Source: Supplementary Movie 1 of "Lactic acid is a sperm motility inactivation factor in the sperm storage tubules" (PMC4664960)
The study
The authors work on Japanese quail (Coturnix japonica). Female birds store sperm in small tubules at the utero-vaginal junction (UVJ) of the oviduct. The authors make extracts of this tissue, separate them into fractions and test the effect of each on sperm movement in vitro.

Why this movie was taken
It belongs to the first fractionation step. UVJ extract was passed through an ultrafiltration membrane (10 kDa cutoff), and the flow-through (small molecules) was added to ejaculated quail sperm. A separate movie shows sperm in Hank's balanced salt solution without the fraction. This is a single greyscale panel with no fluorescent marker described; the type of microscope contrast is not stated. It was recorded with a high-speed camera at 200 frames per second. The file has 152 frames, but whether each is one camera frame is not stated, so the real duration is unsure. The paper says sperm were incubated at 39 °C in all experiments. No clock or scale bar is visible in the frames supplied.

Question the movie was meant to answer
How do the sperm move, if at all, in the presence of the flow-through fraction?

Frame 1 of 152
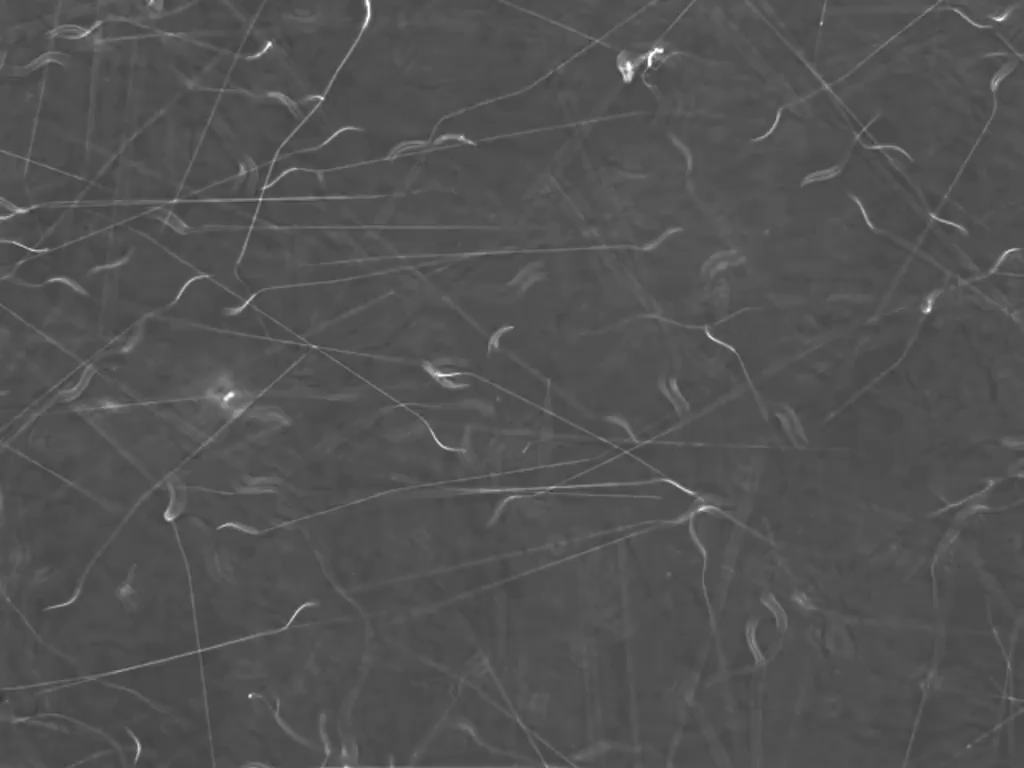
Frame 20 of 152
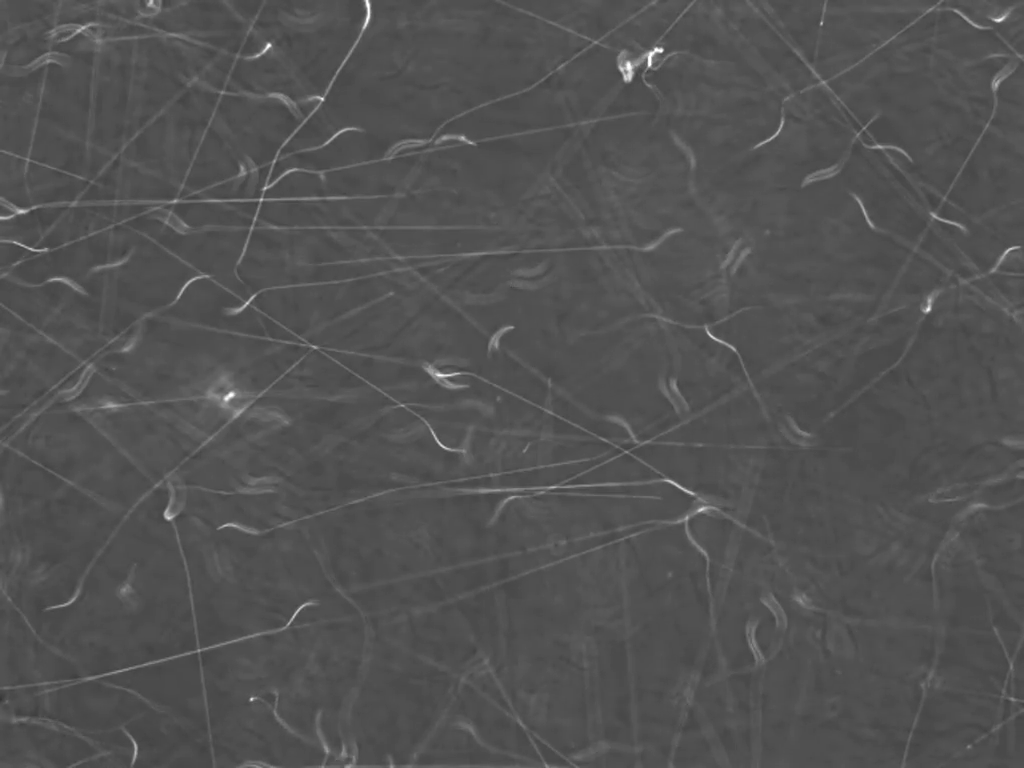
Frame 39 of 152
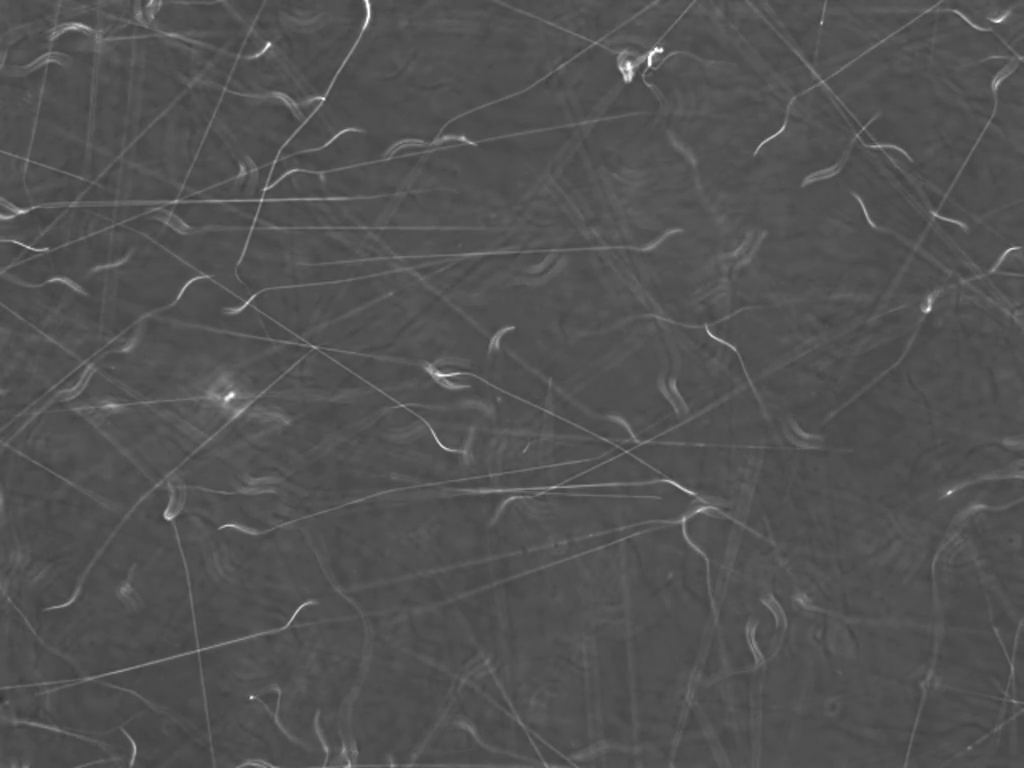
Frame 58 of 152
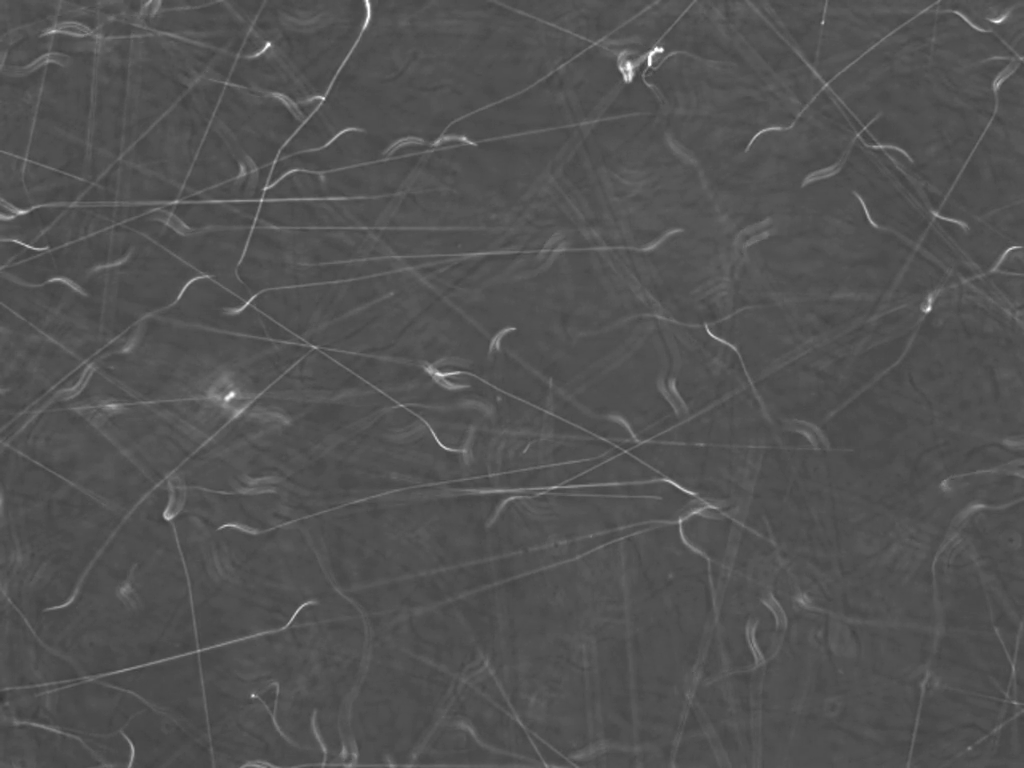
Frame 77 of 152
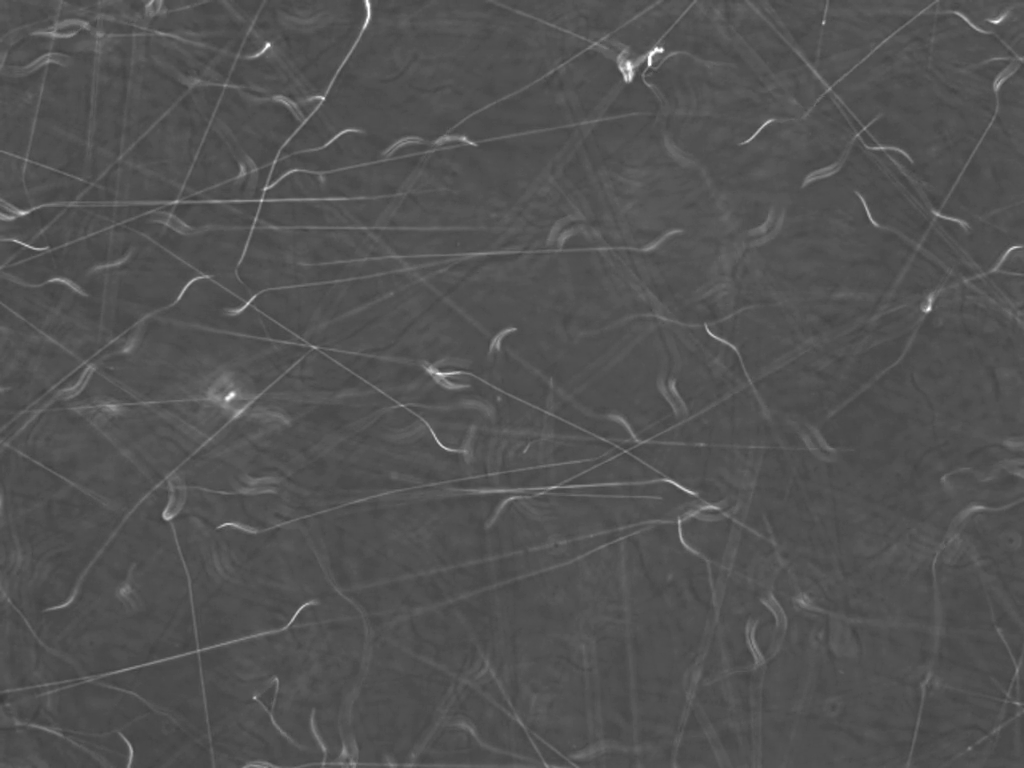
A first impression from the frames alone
The clearest swimmers are all defocused, while the sharp sperm nearby are still or very slow. Seen: the three heads that beat and advance all have doubled, soft outlines, and so does the fourth that slides past a neighbour. The sharp heads in the close-up hold still, apart from one slow cell that hardly advances. Some doubled heads are also still, so the association is incomplete. Inference: if the focal plane lies near a glass surface, immobility could partly reflect adhesion there, with motility surviving in cells off that plane. That would bias any motile fraction measured in one plane. The background does not give the focal depth.

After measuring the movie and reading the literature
Few advancing sperm are blurred; most cells still
In quail sperm slowed by an oviduct extract, the three cells that travel farthest are out of focus, but 19 of 23 blurred heads are as still as most sharp ones and about nine of 36 sharp heads also shift or swing, so one field gives only a weak hint that depth matters.

Female quail keep sperm quiescent in storage tubules. This movie shows ejaculated sperm with the small-molecule fraction of that tissue. The first reader saw that the clearest swimmers have soft, doubled heads while sharp heads are still, and asked whether glass adhesion explains part of the stillness.

The deciding tests (several depths, a coated chamber) cannot be run on these files, and nothing in the frames locates a glass surface. So any statement about adhesion stays untested.

What is seen: three heads travel about 72-97 px and are doubled throughout; a fourth doubled head slides past a neighbour. The doubling is defocus rather than motion blur, since still heads show it too.

The broader contrast came out against the claim. Of 59 scored heads, 4 of 23 broad and 9 of 36 sharp moved more than 10 px (p=0.54), and width did not correlate with displacement. Sharp cells swing, bend or creep in several places. Only long travel favours blurred cells, 3 of 23 against 0 of 36, and its p-value runs from 0.014 to 0.14 with the cut. I drew the list knowing which cells moved.

Adhesion fits only in part. Nineteen of 23 broad heads are still too, some with doubling like that of the swimmers. At 18 readable flagellum points of 20 tried, the tail stayed put: fast lateral SD 0.03-0.25 px. A cell stuck by its head should leave its tail free; a cell stuck along its whole length would not, and that is not excluded. Slight jitter at two points and slow bending at two others count against complete arrest.

In the HBSS control, 40 of 47 moving heads are sharp, though my seeding favours sharp heads; 24 of 92 stayed within 5 px over 30 frames, which speaks for some sticking without the fraction. In the fraction it was 34 of 37. Focus and chamber may differ between the two movies.

I favour (about 65%) flagella that are not beating in most visible cells of this field, with a few residual swimmers off focus by chance or because focus was set on still cells. The cause of the arrest is the paper's inference, not shown here.

The paper does not discuss focus or adhesion. Its scores came from several areas of a dish, and its acid, ATPase and axoneme data give a mechanism independent of glass. The adhesion bias itself is published for fish and coral sperm, and wall gathering for bull sperm. What is left is a sound technical caution, not a finding.

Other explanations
1. Adhesion contributes substantially to the stillness (first reader): about 15%. For: sharp still heads barely drift; long tails lie in one plane; 24 of 92 HBSS heads stayed within 5 px over 30 frames, so sticking may occur without the fraction. Against: still tails at 18 of 18 readable points; 19 of 23 broad heads still; many sharp swimmers in HBSS. Whole-cell sticking is untested.
2. Small numbers and selection: 3-4 cells, one field, cell list not blind; p ranges 0.014-0.14. Enough to account for the association; coexists with the best reading.
3. Operator focused on the abundant still cells, so free swimmers fall off focus: plausible, untestable here, compatible with the best reading.
4. Real depth-dependence of motility (settled immotile cells, survivors elsewhere): about 8%. Not excluded.
5. Motion blur or compression makes the doubling: rejected; doubling is as clear in still heads.

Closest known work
Nearest opened: PMC9951666 (passages): ide sperm adhere to slides and measured motility falls; 0.25% BSA raises it from about 20-28% to 87-89%. Same: adhesion biases motility. Differs: fish; no comparison by focus.
PMC7794428 (passages): coral sperm stick in CASA slides; BSA or caffeine reduces it.
PMC4876399 (passages): bull sperm gather at walls and corners, depending on pH and viscosity. Differs: motile bull sperm in microchannels.
PMC9338266 (passages): Sharkasi chicken sperm bundles stick to walls. Differs: motile bundles, no inhibitor.
PMC4667638: search result only, not opened (surface slither swimming).
PMC4664960 (source, passages): acid lowers motility, ATPase and demembraned axoneme sliding, the last two independent of whole-cell glass adhesion.
Left as new: only that 3-4 progressive cells in one treated field are off focus, which is not a finding on its own.

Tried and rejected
Template tracking of doubled swimmers underestimated travel (static background), replaced by by-eye positions.
Doubling separation as a depth scale: some readings of 19.5-26 px for still cells came from crossing lines and were discarded; the sign of defocus is not recoverable.
Do stuck HBSS heads have beating tails? Neck kymographs were contaminated by passing swimmers: inconclusive.
First tail set: 6 of 10 clean, (560,247) crossed by a swimmer, (640,310) and (650,300) mixed neighbours, (190,580) a flagellum of a doubled head (SD 0.73 px). Extended to 20 points; (530,385) and (820,140) had no readable ridge.
Earlier wording that neck traces were all flat was too strong; (20,208) jitters.
Any movement against focus: no association.
Speeds in micrometres: not calculated, no scale and unsure frame timing.

